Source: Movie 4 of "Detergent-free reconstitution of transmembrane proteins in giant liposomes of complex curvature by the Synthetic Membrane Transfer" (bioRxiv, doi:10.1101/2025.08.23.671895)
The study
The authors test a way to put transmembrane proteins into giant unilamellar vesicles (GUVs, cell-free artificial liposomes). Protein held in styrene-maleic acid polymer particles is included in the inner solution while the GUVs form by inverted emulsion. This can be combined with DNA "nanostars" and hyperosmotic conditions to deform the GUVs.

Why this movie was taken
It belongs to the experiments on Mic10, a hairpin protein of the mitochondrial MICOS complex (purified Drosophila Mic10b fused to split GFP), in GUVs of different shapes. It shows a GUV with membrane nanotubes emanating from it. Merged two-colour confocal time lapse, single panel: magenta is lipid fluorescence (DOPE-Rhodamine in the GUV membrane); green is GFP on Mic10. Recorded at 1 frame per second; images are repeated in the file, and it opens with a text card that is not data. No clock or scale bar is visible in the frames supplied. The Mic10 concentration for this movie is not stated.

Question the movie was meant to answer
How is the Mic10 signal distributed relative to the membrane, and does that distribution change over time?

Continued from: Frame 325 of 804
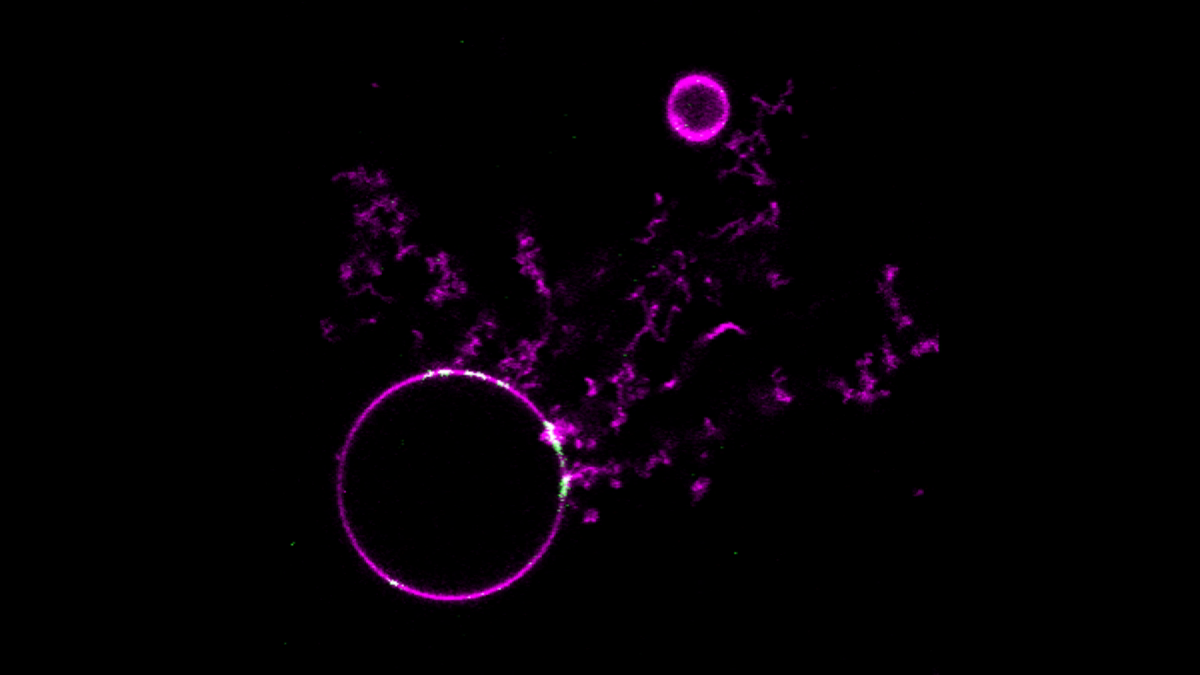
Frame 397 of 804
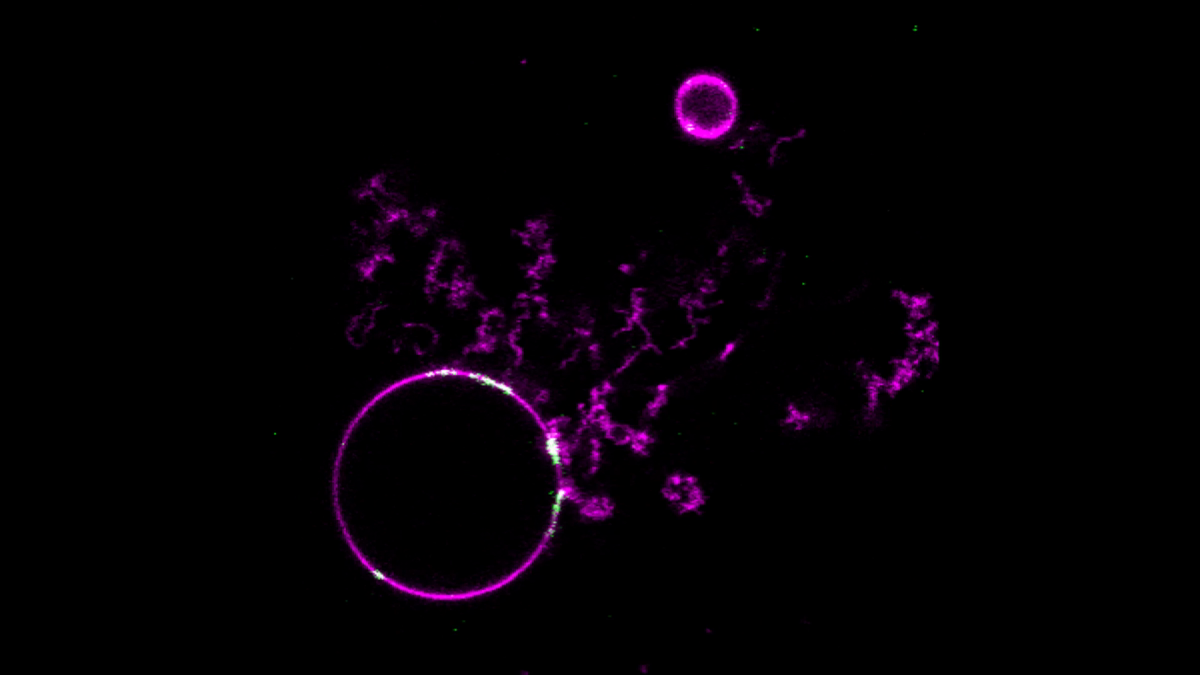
Mic10 vacates the wall between the two tube bases while holding at the bases themselves. GFP had bridged the two clusters since the first image; within about 4 s, early in this interval, it falls to the bare-wall level, leaving continuous lipid and two separate cores. The bridge is therefore much less firmly held than the cores, either protein that spread away or was taken up by them, or a thin strip that left the focal plane.

The two clusters, their necks, the streak above them and the tube-free spot opposite also turn the same way by a few degrees. Because even the tube-free spot keeps pace this time, slight rotation of the whole vesicle explains this shift better than necks dragging Mic10 along.

Other margins change too. GFP spreads along the wall below the lower patch, retracts and reappears, and two upper patches become one longer streak, through either rearrangement or refocusing.

The smooth tube lengthens into view, bends and largely leaves the plane. Its inner end meets kinked tubes leading toward the GUV, so segments of different stiffness may be connected. Both kinds remain almost GFP-free.

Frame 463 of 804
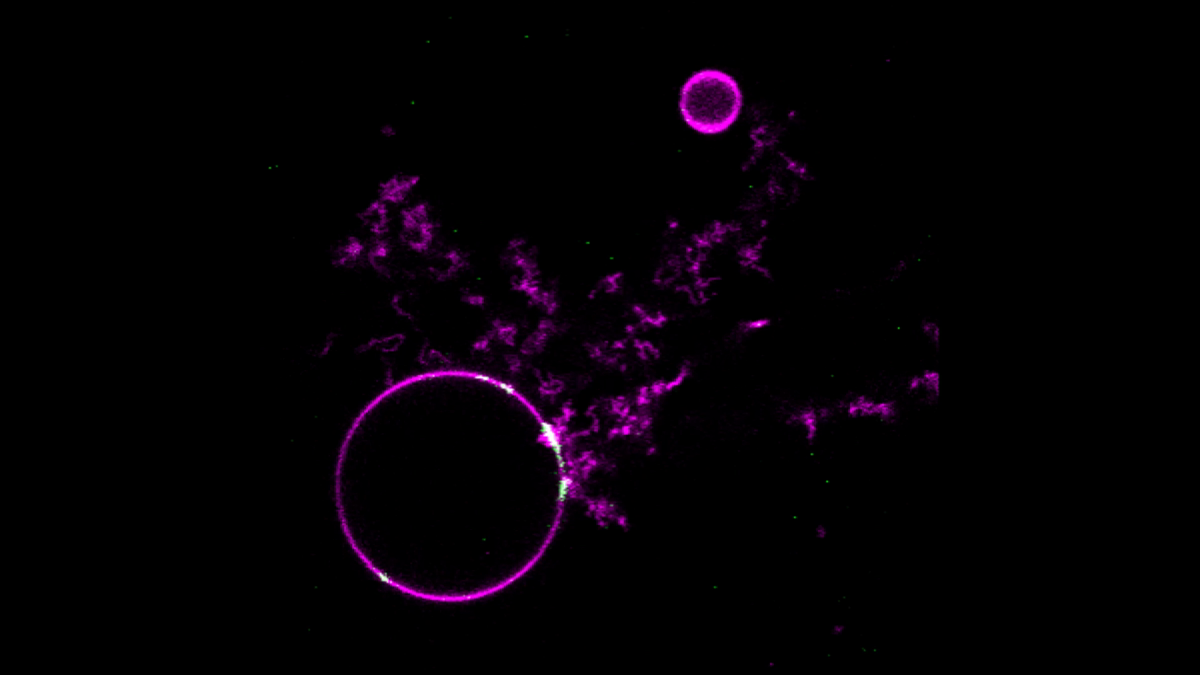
Mic10 remains held at the two tube bases while the tubes coil, loop and leave the focal plane around them. This extends the evidence for persistence: both patches stay in every view through many tube shapes, so tube motion is not dislodging the protein.

The patches also show finer structure. Where tubes join the wall, lipid and GFP are both high, but beside each junction GFP exceeds lipid along ordinary-looking wall. Mic10 therefore seems to abut the necks rather than only line them, which probably means neck-associated assemblies spread onto flatter membrane, unless further necks lie out of plane.

Their edges keep changing. GFP below the lower patch largely disappears, the streak nearest the vesicle's top thins, and by the end faint GFP extends between the two tube-base patches. Exchange at the margins or slight tilting would fit.

The tube-free spot on the opposite wall persists, so a visible neck still seems unnecessary for clustering. Tubes stay almost GFP-free.

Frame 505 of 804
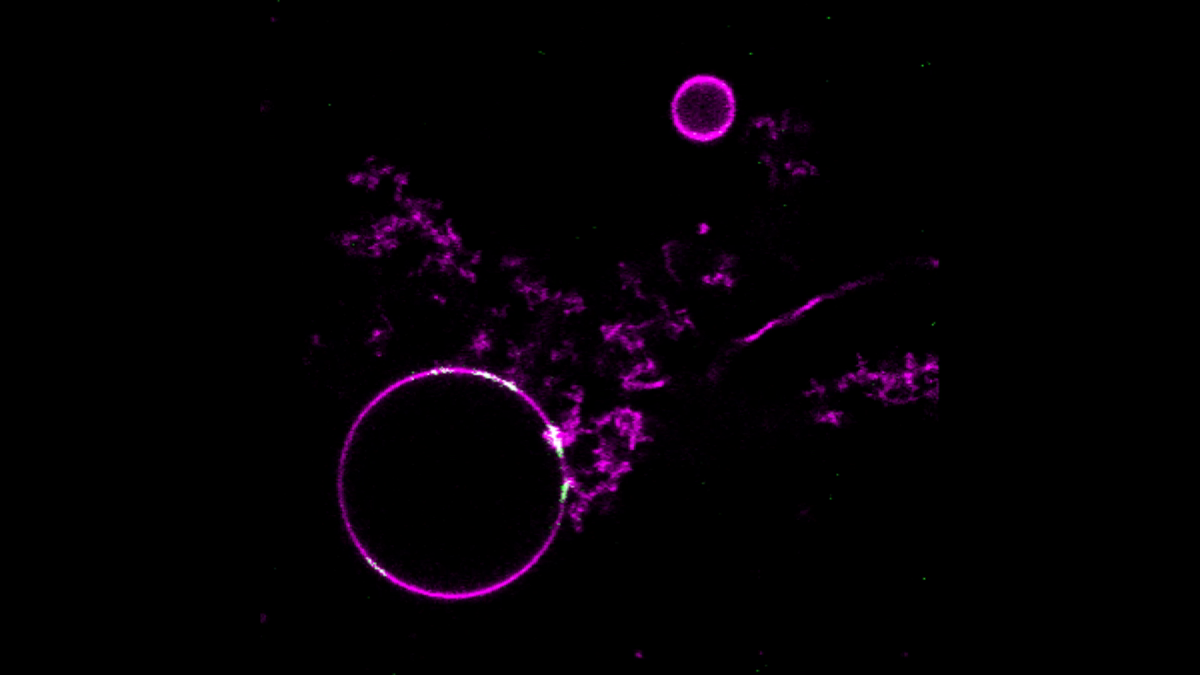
Mic10 keeps its two main clusters at the tube bases, but their surroundings change. The faint GFP that linked them thins to a gap, while the streak nearer the vesicle's top lengthens and a further patch appears beyond it, close to the apex. Meanwhile the tube-free spot on the opposite wall stretches into a short streak. A slight tilt of the vesicle, carrying different parts of broad, irregular patches through the focal plane, could explain gains and losses at once; slow spreading or exchange within the bilayer remains possible.

The tube-free signal is therefore probably a patch or group of clusters rather than a single point. With still no tube beside it, it again suggests that self-association can hold Mic10 together without a visible neck.

The tubes beside the lower cluster fold into an open loop without dislodging it. The smooth tube comes into view over a long stretch, first S-shaped, then straighter, and even this length is almost GFP-free, strengthening the case that Mic10 is scarce along tubes.

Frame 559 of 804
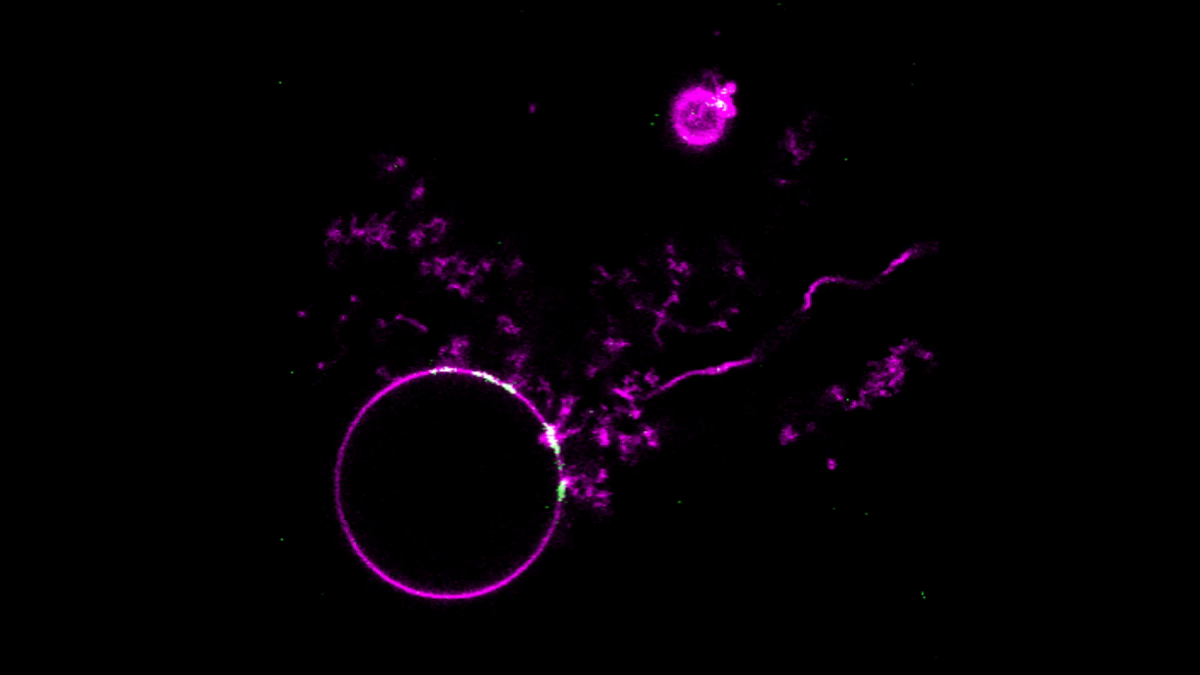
Mic10 without a visible tube moves while Mic10 at the tube bases does not. The tube-free signal opposite travels about 10–15° along the wall within roughly 4 s, as the two necks and their clusters stay within a degree or two of where they were; it then dims and disappears. A turning vesicle would have carried both, so this is better read as a cluster drifting in the fluid bilayer, or as different clusters crossing the plane in turn. Leaving focus is likelier than dispersal for the final loss, since this signal has vanished and returned before. The contrast supports the idea that necks, rather than cluster size alone, hold the main clusters in place. The streak and apex patch higher on the tube-bearing wall also remain.

The smaller vesicle's buds come back into view, and GFP reappears where they meet the vesicle, so Mic10 was probably carried out of the plane with the buds and retained beside them. The junction remains too crowded to resolve single necks.

The smooth tube can now be followed almost continuously from its far end to the kinked tubes near the GUV, making a connection more plausible. Mic10 remains scarce along it, even as its bends shift, so a continuous membrane path, if present, has not visibly drawn protein outward.

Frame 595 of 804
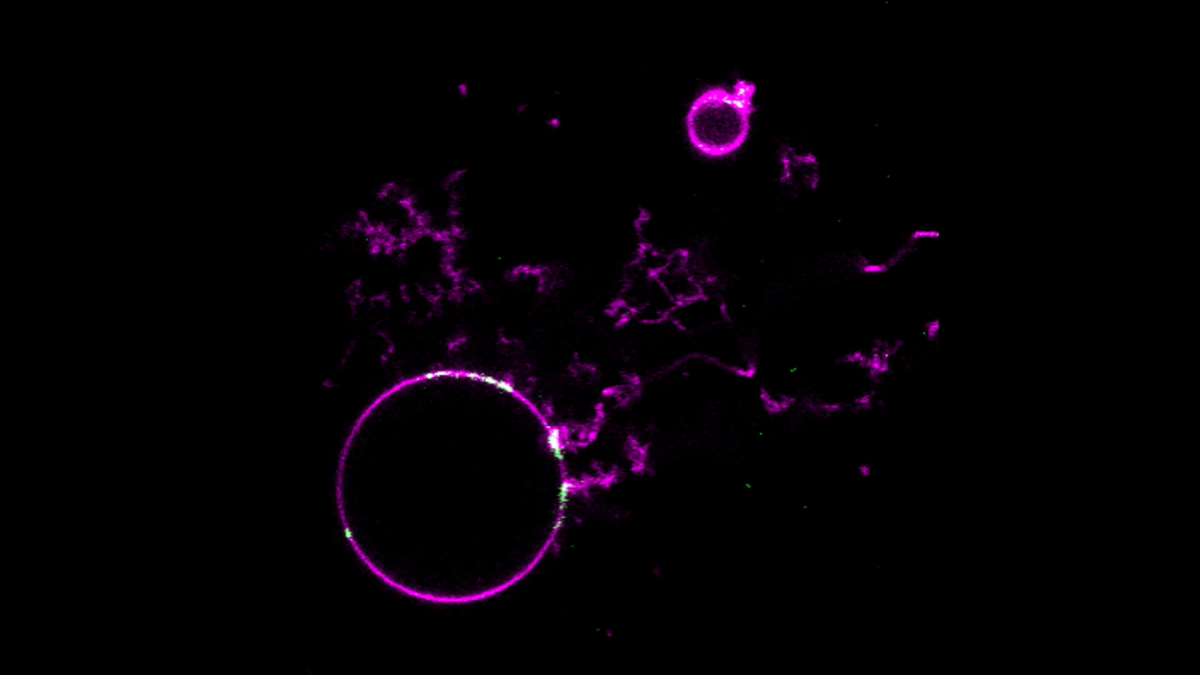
Mic10 remains at the two tube bases, where GFP stays put while the tubes refold. By the end, one tube runs almost straight out from the lower cluster, whose GFP sits at the junction and continues along the wall below it, but does not follow the tube outward.

The tube-free signal opposite returns, faintly and then as a compact spot, but about 15° farther along the wall than where it was lost, continuing the way it had been moving. The tube bases have not turned with it. A cluster that drifted on while out of focus would explain this, as would a second cluster entering the plane. It strengthens as GFP spreads below the lower cluster and as the apex patch, which had faded, reappears, so a slight vesicle tilt could contribute to what is in view.

Some outer tubes now lie in one plane and resemble a net with three-way junctions. Real junctions would be saddle-shaped like necks, yet these show almost no GFP. Saddle curvature alone may therefore be insufficient, or Mic10 may never reach them; crossing tubes could also mimic junctions.

The smooth tube becomes nearly continuous, then its middle leaves focus. On the smaller vesicle, GFP beside the buds fades and returns, again consistent with retention there.

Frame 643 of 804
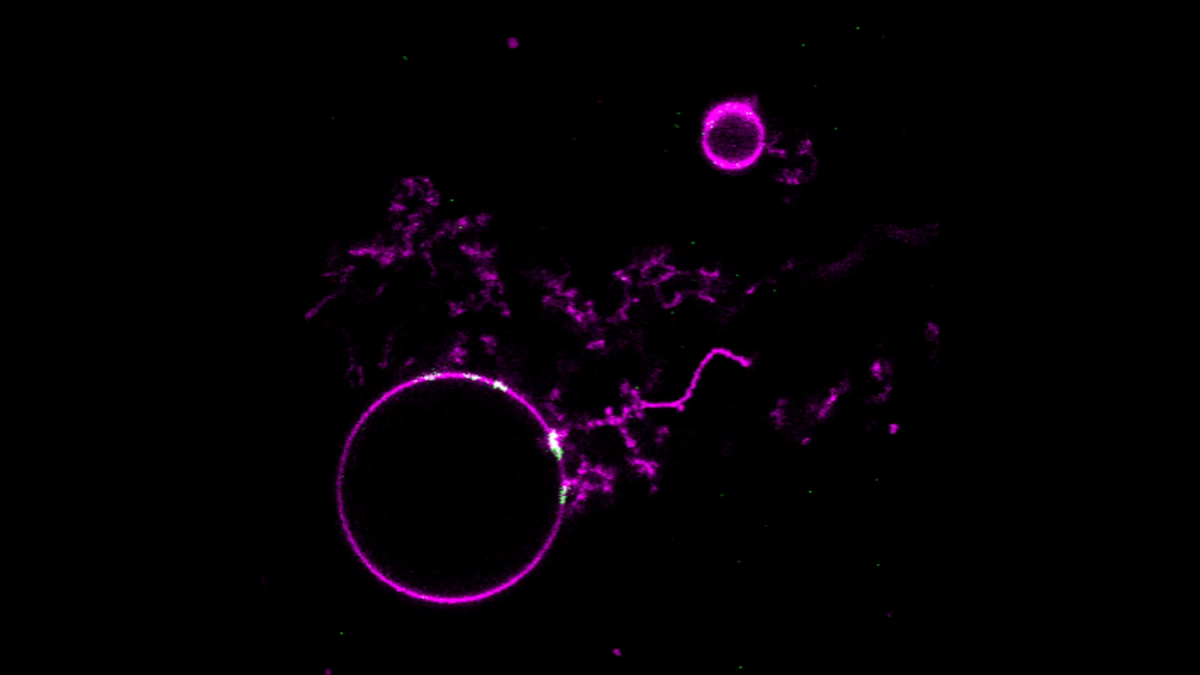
Mic10 stays at the two GUV tube bases while a nearly continuous lipid path opens in view beside it. The smooth tube drops largely out of focus, returns, then bends into an S. Its inner end meets a kinked, branching tube leading back to the upper cluster, the clearest support yet for a connection. GFP stops near the wall, so Mic10 has apparently not spread along this path. Large assemblies or a preference for the neck could both hold it back.

The tube-free spot opposite fades away while GFP below the lower cluster is still strong; that GFP shrinks only later. This weakens my earlier idea that one vesicle tilt explains both, leaving room for local rearrangement. The upper streak also breaks into shorter pieces.

The outer net soon loses its pattern, so some apparent three-way junctions were probably crossings, which weakens the argument against saddle curvature. The smaller vesicle's buds and their GFP leave view together, consistent with focus loss.

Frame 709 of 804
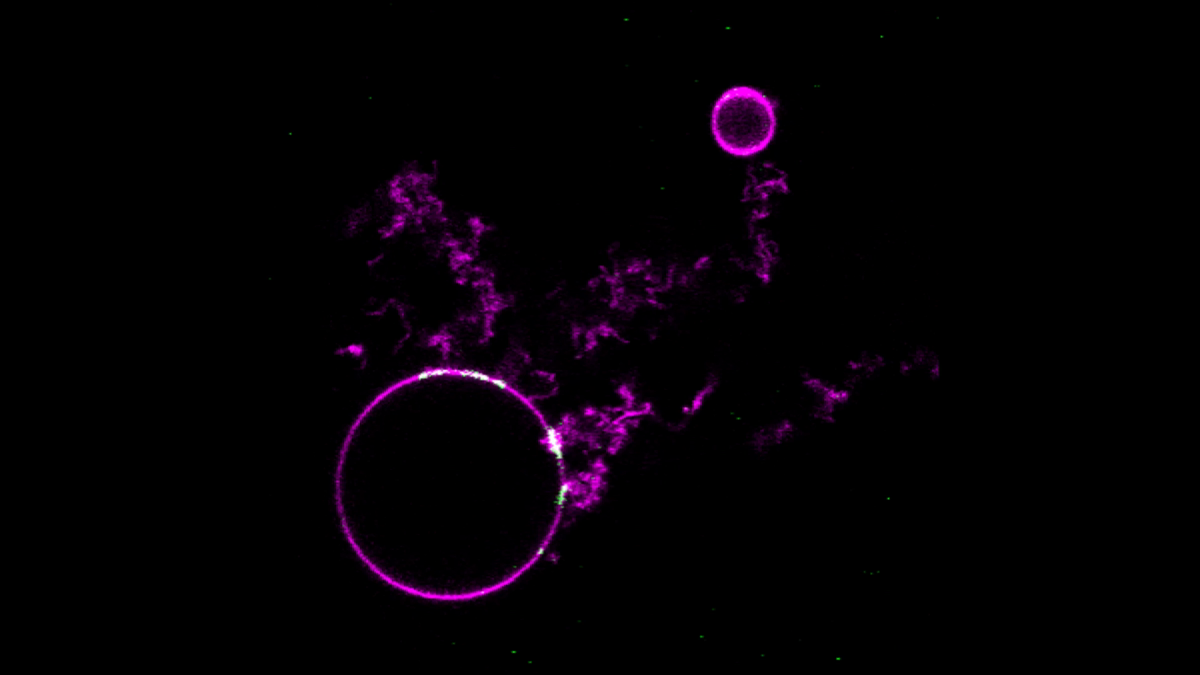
Mic10 keeps its clusters at the two tube bases while GFP higher on the GUV wall rejoins. The pieces of the upper streak lengthen into an almost continuous arc across the apex, beneath a tube that comes down close to the wall. The earlier break therefore was not lasting dispersal; either pieces came back into focus or neighbouring clusters met within the fluid bilayer.

GFP spreads below the lower cluster and retracts again. The tube-free spot opposite reappears briefly during that spread but vanishes before it ends, so a simple shared tilt still fits poorly. By the end, a small GFP spot marks the wall farther below, with a lipid fragment just outside, possibly a neck partly in focus.

The smooth tube near the GUV breaks into short visible lengths as it leaves focus, while another smooth stretch appears farther out; they may be separate tubes. A column of tubes also comes into view beside the smaller vesicle, probably by reorientation rather than growth. All remain almost GFP-free.

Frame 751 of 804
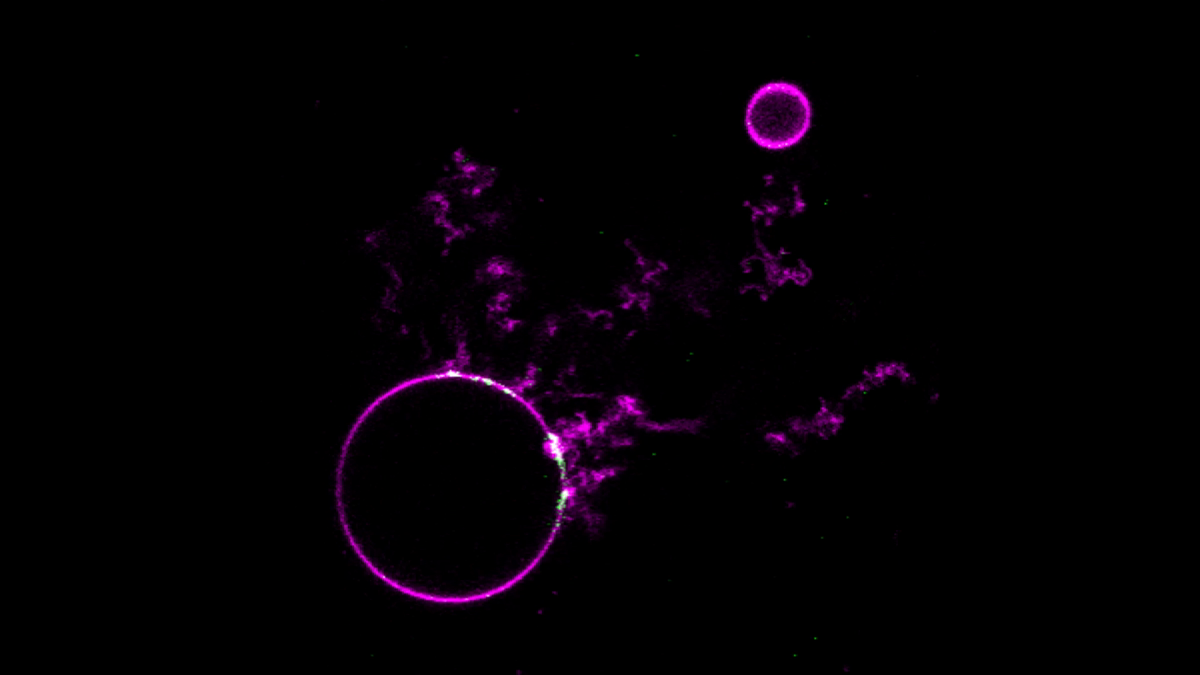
Mic10 still holds at the two tube bases, and a third site now looks like a neck. The arc across the GUV's apex breaks up again, leaving a compact spot where GFP and lipid are both high at the foot of a tube that rises from the wall. Shorter GFP pieces continue beside it, some close to other tube bases. The broad arc may therefore have been several neck-associated clusters seen together, although self-association along flatter wall remains possible.

Faint GFP again bridges the two main clusters and extends below the lower one, so their margins keep changing while their cores stay. The small spot farther down the wall vanishes early, leaving its suggested neck unconfirmed.

The smooth tube repeatedly comes into view as a path into the kinked tubes beside the upper cluster, once over a long arch. This again favours a connection over the separate tubes I suggested last time, and it remains almost GFP-free throughout.

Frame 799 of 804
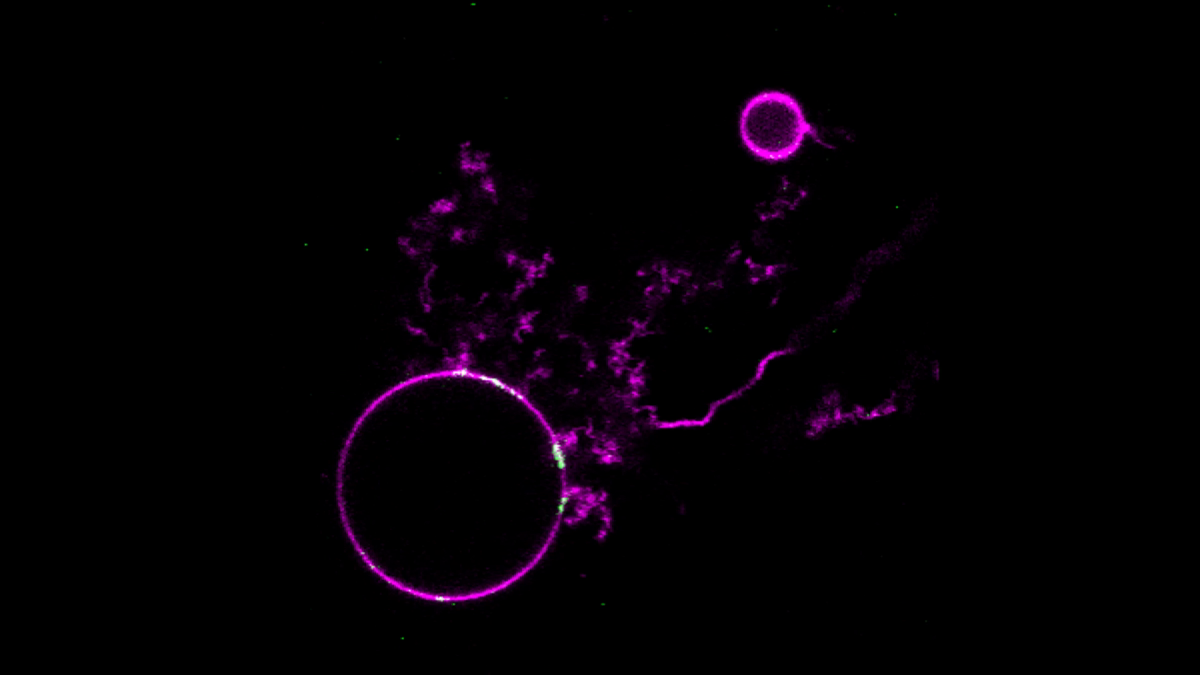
Mic10 ends the recording at the same two GUV tube bases where it first appeared, 99 s earlier, although the tubes have refolded throughout. In this last interval both necks turn by about 5° and their clusters turn with them; the streak near the apex makes a similar turn, so the vesicle probably rotated. The faint GFP bridge between the two clusters narrows to a gap while their cores persist. This answers the persistence question for cluster position, but cannot separate locked oligomers from steady exchange.

On the far wall, GFP brightens at one site, is lost and returns there, while a second site lights up near the vesicle's bottom. Several small clusters entering and leaving the focal plane probably explain this better than the single patch I favoured earlier; neither site has a visible tube.

The smaller vesicle now shows a lipid-rich bud and then a short tube flaring from its wall. A few faint GFP specks lie on the bud, no stronger than those scattered around the rest of the rim, and none is clear at the flare. A neck may therefore be insufficient to gather detectable Mic10, favouring self-association as a contributor, unless protein is sparse or just out of focus. The long smooth tube, kinked as it bends, remains almost GFP-free.

